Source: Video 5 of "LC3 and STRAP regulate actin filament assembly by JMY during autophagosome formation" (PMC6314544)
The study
The authors use live imaging of cultured human U2OS cells, together with purified proteins, to ask how JMY, a protein that promotes actin filament assembly, is regulated during autophagy. LC3 is an autophagy protein found on autophagosomal membranes.

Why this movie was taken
It allows JMY, LC3 and filamentous actin to be watched together in the same living cell. U2OS cells co-express mTagBFP2-lifeact (filamentous actin, shown in magenta), GFP-LC3 (green) and JMY-mCherry (red); overlap of red and green appears yellow. According to the matching figure, the cells were starved in HBSS to induce autophagy; the methods say starved cells were imaged with 100 nM Bafilomycin A. Spinning-disk confocal, 37°C, single merged panel. Frames are 1 s apart, with the printed clock running from 0 to 103 s. Scale bar 5 µm. White arrowheads were added by the authors to mark puncta of interest.

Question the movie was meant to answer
Where are JMY, LC3 and filamentous actin relative to one another, and how do the JMY and LC3 puncta behave over time?

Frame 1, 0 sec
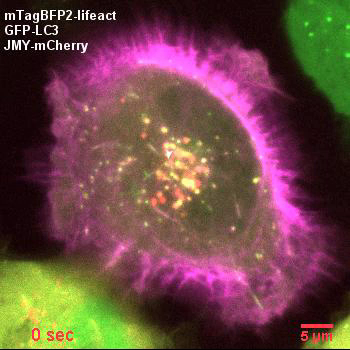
Starved U2OS cells are recycling their own cytoplasm. In autophagy generally, a membrane carrying lipidated LC3 grows around cargo, closes into an autophagosome, and fuses with lysosomes. Bafilomycin A blocks lysosomal acidification, so LC3-bearing compartments pile up instead of being cleared. JMY binds LC3 through its N-terminal region and can nucleate actin filaments through its WH2 domains, with or without Arp2/3 [PMC4532831], so JMY on these membranes could build actin that shapes or propels them. The movie asks whether JMY, LC3 and filaments meet on the same structures, and whether those structures move.

Autophagy already looks well advanced in the central cell: large puncta carrying both JMY and LC3 crowd together deep in the cell, probably near the nucleus, while smaller ones are scattered toward the edge. The overlap is incomplete. Some large bodies are mainly JMY. They may be JMY membranes with little LC3, or older compartments stripped of it; acid quenching of GFP is less likely in bafilomycin. A few small puncta are mainly LC3. A neighbour with little visible JMY-mCherry also has LC3 puncta, so high JMY expression is not needed to form them.

Lifeact shows most filaments in the cortex and spiky protrusions, with thin strands among the puncta. At least one small punctum far from the cluster also carries strong lifeact together with JMY and LC3, so filaments probably sit on some of these membranes. The arrowhead marks a double-positive punctum at the cluster's edge; whether it travels cannot yet be judged.

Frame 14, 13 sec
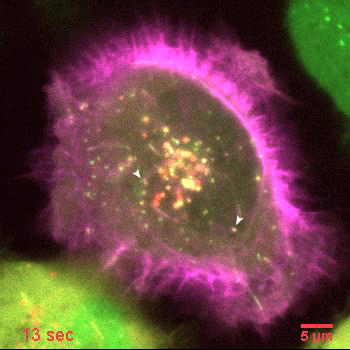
Individual JMY-LC3 compartments are being moved while most of the store stays put. The punctum the authors follow leaves the edge of the central cluster and travels nearly 5 µm outward along a bent path in 13 s, roughly 0.35 µm/s on average. It is slower from about 2 to 6 s, below 0.3 µm/s, and faster afterward. Travel this directed is hard to explain by diffusion alone. Microtubule motors are known to move autophagosomes, but actin assembled by JMY could also push one. No tail can be resolved behind it against the crowded cluster. A thin lifeact-positive strand lies ahead from the start, and the punctum reaches its end by about 10 to 11 s, so a filament could also guide it or simply be crossed.

The authors now also mark a small punctum near the opposite side of the cell, which has barely shifted since the start. Lifeact is strong on it, together with JMY and LC3, throughout these 13 s, so filaments probably coat or abut this membrane. Actin at a JMY-LC3 membrane is therefore not enough by itself to make it travel; the filaments may have to grow on one side, or the membrane may be held. The large JMY-LC3 bodies and the cortex hold their places, so the movement is selective, not whole-cell drift.

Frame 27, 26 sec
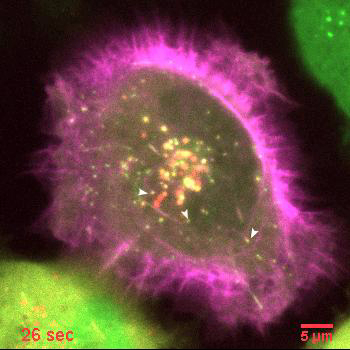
A JMY-LC3 compartment leaves filaments behind as it starts to move, which is the pattern an actin comet would make. The punctum that had been nearly still sets off at about 15 to 16 s and covers nearly 3 µm by 26 s, mostly at about 0.25 µm/s. By 17 to 18 s its lifeact separates from it and forms a patch just behind. The patch stays at the departure site while the punctum moves on, so the gap opens from 0.8 µm to about 1.5 µm by 20 s as the patch fades. The punctum keeps its JMY and LC3 but loses most of its lifeact. A delay between markers cannot explain this, since the punctum moves only about 0.3 µm per frame. From about 24 s a short lifeact streak again trails it. Filaments assembled on the rear of the membrane and left in place would look like this, although the movie does not show that JMY made them or that they push.

The other compartments follow their own courses. The punctum that had moved outward turns, covers roughly 2 µm, then stalls from about 19 s beside a large JMY-rich body. A third small punctum crosses about 2 µm beneath the cluster between 22 and 26 s, near 0.5 µm/s, with no clear tail. Such independent headings argue against bulk cytoplasmic flow. Microtubule transport remains possible for these two, while the central store barely moves.

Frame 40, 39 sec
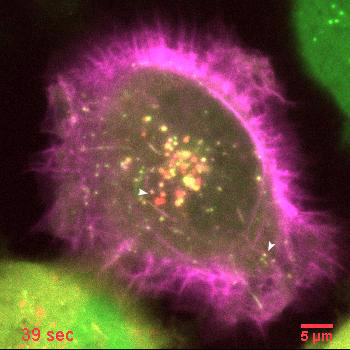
The outward-moving JMY-LC3 compartment keeps a faint lifeact streak behind it during its run and loses that bias when it stops. It moves at about 0.2 µm/s until 30 s, speeds up to roughly 0.35 µm/s, covers some 2.5 µm by 37 s, and slows beside a small LC3 group near the cell margin. From 26 to about 31 s the streak runs back along its path for about 1 µm, and lifeact stays higher behind it than ahead of it until 37 s. Once it pauses, at 38 to 39 s, the two sides are nearly equal. This extends the sign of a tail seen when it set off. The streak is weak, however, and the surrounding filaments are uneven, so a microtubule motor is not excluded.

The punctum under the cluster travels about 3.5 µm by 35 s, nearly 0.4 µm/s, then runs into another small punctum; the two overlap briefly and then sit as a pair. It shows no clear lifeact tail at similar speed, so it may use another motor or filaments too sparse to see. The first punctum stays parked next to its JMY-rich neighbour.

Meeting other compartments could help autophagosomes fuse with partners, and these encounters look like possible tethering. The puncta remain separate, however, so no fusion is shown, and crowding or chance contact could also stop them.

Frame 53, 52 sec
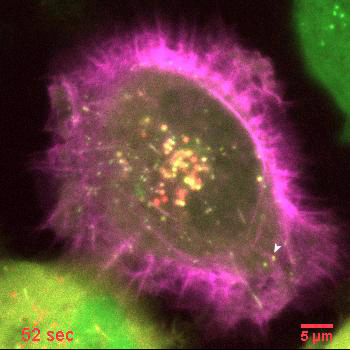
Two JMY-LC3 compartments set off again, each with lifeact on the side it is leaving. The first punctum, parked since about 19 s, shows lifeact spreading behind it from about 43 s. It then moves roughly 1.5 µm back toward the cluster and by 47 to 48 s reaches a JMY-LC3 body there and can no longer be told apart. A lifeact patch stays at its parking place until at least 49 s. This repeats the departure seen earlier in the other punctum: filaments remain where the membrane was. Assembly at the rear of a JMY membrane would explain both, though pushing is inferred, not seen.

The outward-moving punctum lingers by the LC3 group near the margin until about 43 s, then separates and creeps a little over 1 µm further out at about 0.13 µm/s, slower than its earlier runs. A lifeact streak about 1 µm long points back along its path for much of this creep. At 50 to 52 s it meets another small punctum just ahead, and the two can no longer be resolved, so contact is clear but fusion is not. Leaving the LC3 group weakens my suggestion of tethering: that stop was a pause or a transient contact.

The JMY-rich bodies rearrange too, from a compact clump into separate rounded bodies by 50 to 52 s. They could be pulled apart by motors or local actin forces, or a membrane could have divided; adjacent vesicles drifting apart looks the same. The main cluster holds its place.

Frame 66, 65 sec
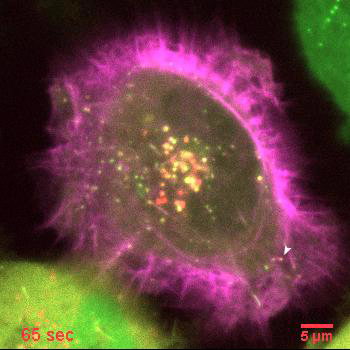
The meeting near the margin comes apart: the followed JMY-LC3 compartment and its partner resolve again into two puncta by about 54 s. The authors' arrow follows the leading one, which creeps just over 1 µm outward in 13 s, about 0.1 µm/s, while the other lags behind until they are about 1.2 µm apart at 65 s. After such close overlap it is uncertain which of the two is the original. Both carry JMY and LC3, so two membranes met and stayed distinct, or one divided.

Lifeact runs between the pair as a thin bridge, clearest from about 63 to 65 s where LC3 is weak. The drawn-out signal is therefore mostly a trailing compartment plus a line of filaments, not a single punctum with a comet. The filaments could be a tail from the leading membrane that reaches its neighbour, or a link that holds both back, which would fit the slow pace.

In the central store, the JMY-rich bodies that had separated by 52 s crowd together again by 65 s, so their earlier parting looks more like shifting contacts than division. Next to them, a body with joined JMY-rich and LC3-rich parts resolves into two by about 58 to 61 s, either by division or because touching vesicles separated. Several small, mainly LC3 puncta become clearer nearby; they could be young autophagosomes, or have moved into focus.

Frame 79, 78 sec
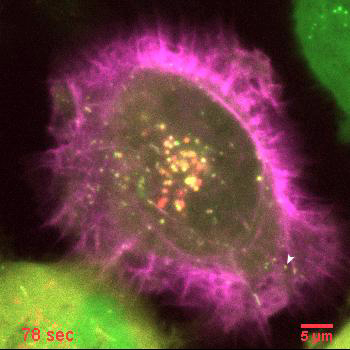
The followed JMY-LC3 punctum near the margin leaves its trailing neighbour and resumes its run. It barely moves until about 69 s, then covers roughly 1.3 µm outward by 78 s, about 0.15 µm/s, along a new heading. The trailing punctum stays behind and the lifeact bridge between them fades, so that link was transient. As the run proceeds, JMY and lifeact on the moving punctum fall, until by 75 to 78 s it is a compact spot dominated by LC3 with no resolvable lifeact tail. Movement at this pace therefore does not need visible actin on the membrane. Too few filaments to detect could still push it, or a motor could be pulling.

Toward the cell edge from the central store, an LC3-rich and a more JMY-rich punctum about 1.7 µm apart come to touch by 76 to 78 s; they stay distinguishable, so this is contact, not proven fusion. The small LC3 puncta beside the store lose definition from about 67 s, leaving the diffuse LC3 patch that has been there since the start, so their earlier sharpening is weak evidence for new autophagosomes. At the store's edge, a stretched JMY-LC3 body gives way by about 76 s to two separate parts, either by division or because touching vesicles slid apart. A JMY-rich body lengthens beside a thin lifeact strand, which could reflect filament forces or merely overlapping vesicles.

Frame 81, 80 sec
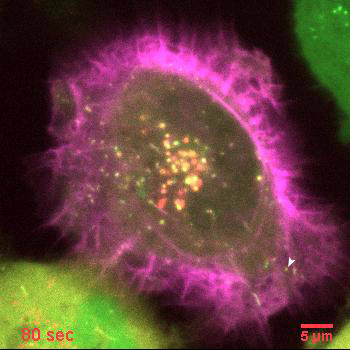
The followed JMY-LC3 punctum near the margin keeps inching outward, about 0.4 µm in 2 s, or roughly 0.2 µm/s. That is close to its pace before 78 s, so this is the same run continuing. It stays small and compact, with no lifeact tail resolved even as it moves. This gives no new support for a lasting actin comet, though a few filaments or a motor could still be driving it.

Beside the central store, the LC3-rich and JMY-rich puncta that had just touched turn about each other and part, reaching nearly 1 µm between centres by 80 s. Their meeting was therefore a brief contact that kept the two membranes distinct, not the start of fusion. Forces acting separately on each, or Brownian jostling, could have parted them.

The JMY-rich body beside the thin lifeact strand stays elongated and in place, so its shape is not a momentary flicker, but the strand's role remains unproven.

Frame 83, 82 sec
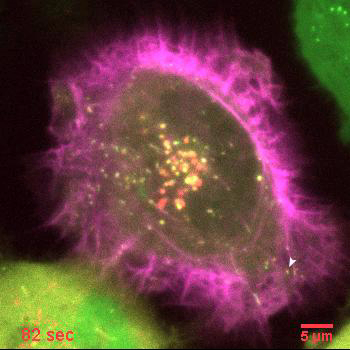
A small JMY-LC3 compartment leaving the central store draws out a lifeact streak as it goes, the clearest sign yet of a tail. Now on the far side of the store from the mobile small puncta, it covers about 0.9 µm from 80 to 82 s, roughly 0.4 µm/s and faster than the followed punctum. Over these frames the streak lies behind it, along the path it has just taken, and little lies ahead. That polarity is what assembly on the rear of a JMY membrane would give. A filament already lying along the path, used as a track, would be expected to show ahead of the punctum too, but could be too faint there.

The followed punctum near the margin continues its slow outward creep, roughly 0.4 µm in 2 s, within the pace of its current run. Its LC3 signal holds steady and its JMY and lifeact remain low. It now lies about 1 µm from another small punctum, with no fusion and no lifeact tail, so the two moving compartments differ in visible actin.

The pair that had just parted remains separate, a little over 1 µm apart, but swings from roughly end-on to side by side, so smaller compartments beside the store are more mobile than the store itself. Below them, several small LC3-bearing puncta sharpen into a short row, more likely by moving or refocusing than by forming in 2 s.

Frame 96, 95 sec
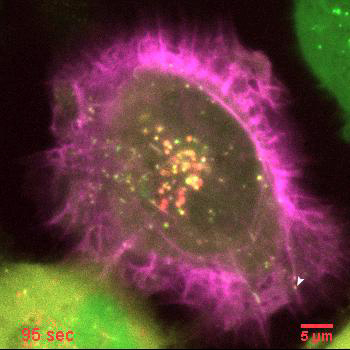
Two JMY-LC3 compartments run at once and show different relations to actin. The one leaving the central store keeps its pace of about 0.4 µm/s until 87 s, with a lifeact streak of up to about 2 µm behind it on the path it has taken. It then turns, slows to about 0.2 µm/s, and the streak fades by about 90 s. A tail that trails the fast run and is lost with the turn and slowdown is what propulsion by actin assembly predicts, though the timing alone does not prove it pushes.

The followed punctum near the margin makes a sustained outward run of about 2.7 µm in 13 s, at a fairly even 0.2 µm/s, and its JMY and lifeact signals recover from about 86 s. By 95 s it lies against a thin lifeact strand that extends both behind it and beyond it. The strand was already present beside its path well before contact, so this is more likely a track or bundle in the peripheral actin than a comet made by the punctum, although JMY could have added filaments. Myosin on this bundle or a motor on an unseen microtubule could also drive the run.

In the central store, a body with an LC3-rich core and JMY-rich edge changes shape: by 93 to 95 s, a small LC3-rich punctum stands out at its lower end, below an elongated JMY-rich part. It could be budding or touching vesicles sliding apart. The neighbouring JMY-rich body still lies against its lifeact strand, a lasting association of unproven effect.

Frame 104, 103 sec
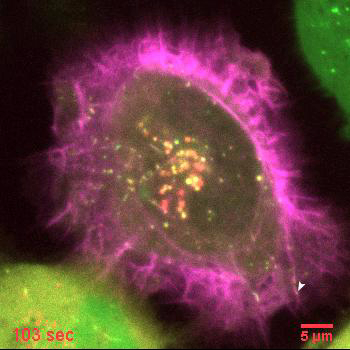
The followed JMY-LC3 punctum slows again near the cell margin, adding only about 0.8 µm in 8 s (roughly 0.1 µm/s), half its previous pace. It stays against the lifeact strand, so contact with filaments does not by itself ensure fast movement. The strand could be a track, a constraint or partly a product of JMY.

In the central store, the elongated JMY-rich body resolves into a beaded column by about 100 s. The LC3-rich punctum stays at its end rather than leaving, which weakens the budding idea from 95 s. A stretched tubule beginning to divide or a chain of adhering vesicles would both fit. Small LC3-bearing puncta outside the store also form a curved row by 102 to 103 s, probably by moving or refocusing.

Over the movie, JMY and LC3 share many compartments that move independently in stops and starts. Several of them leave lifeact behind when they set off or trail a short streak while running, which fits brief actin comets. Other runs show no resolvable tail, so actin need not power every movement. No completed fusion is demonstrated, and motors on microtubules are not excluded.

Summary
In starved cells, LC3 marks autophagosomal membranes, and bafilomycin A blocks acidification so these membranes accumulate. JMY can nucleate actin filaments, so JMY on these membranes could build actin that moves or shapes them. Here, large JMY-LC3 compartments stay clustered near the cell centre for 103 s, while small ones travel independently in runs and pauses. One leaves the cluster, covers nearly 5 µm by 13 s, parks beside a JMY-rich body from about 19 s, then returns to the cluster at 44 to 48 s, leaving lifeact at its parking place. A second crosses beneath the cluster from about 22 to 35 s and stops beside another punctum. A third sits still with strong lifeact until about 15 s, leaves that lifeact behind as it departs, and ends about 14 µm further out, moving at about 0.1 to 0.4 µm/s between stops. It meets another punctum at 50 to 52 s, so its identity afterward is less sure. A fourth leaves the store and runs at about 0.4 µm/s with a lifeact streak behind it from about 80 to 88 s. Most lifeact stays in the cortex and protrusions. Actin comets are a good fit for several runs; myosin or microtubule motors may power others.

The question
The movie answers much of this. JMY and LC3 clearly share many puncta throughout (0 to 103 s), though some bodies are mainly JMY and some puncta mainly LC3. Their behaviour is also clear: a stable central store with small puncta moving independently. Lifeact sits on or behind some moving puncta: it stays at the departure site at 17 to 20 s and 43 to 49 s, and forms short streaks behind them at 24 to 31 s, 42 to 50 s and 80 to 88 s. It is not resolved during other runs, including 75 to 82 s, and from 95 s the followed punctum lies on a strand that was there before it. Visible tails are therefore brief and intermittent. Whether JMY builds that actin, or actin drives the movement, is not shown here. In companion movies of this study, a JMY punctum draws out an F-tractin tail, and LC3-JMY puncta in a cell given the Arp2/3 inhibitor CK666 barely move, which favours actin-driven motility; different cells were compared.

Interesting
1. JMY and LC3 are unequally shared. JMY-rich bodies persist at the lower edge of the store, and one elongates into a beaded column by 100 to 103 s. They could be JMY membranes with little LC3, late compartments stripped of LC3, or tubules starting to divide; acid quenching of GFP is less likely in bafilomycin. I am confident of the unequal signal, less of its meaning. LAMP1 labelling and super-resolution imaging of separate channels would test this.

2. LC3 puncta also rearrange in a neighbour with little visible JMY-mCherry, forming a row by 65 s. High JMY may not be needed for movement, but endogenous JMY is unseen, so my confidence is moderate. Tracking puncta after JMY knockout, with nocodazole or Arp2/3 inhibition, would help.

3. Actin on a JMY-LC3 membrane does not by itself mean movement: the third punctum holds strong lifeact for 15 s before it runs. Motion may start when a filament coat breaks to one side, as beads coated with actin nucleators do. My confidence is moderate for the sequence and low for the cause. Faster imaging of lifeact before and after departure, with CK666, would test it.

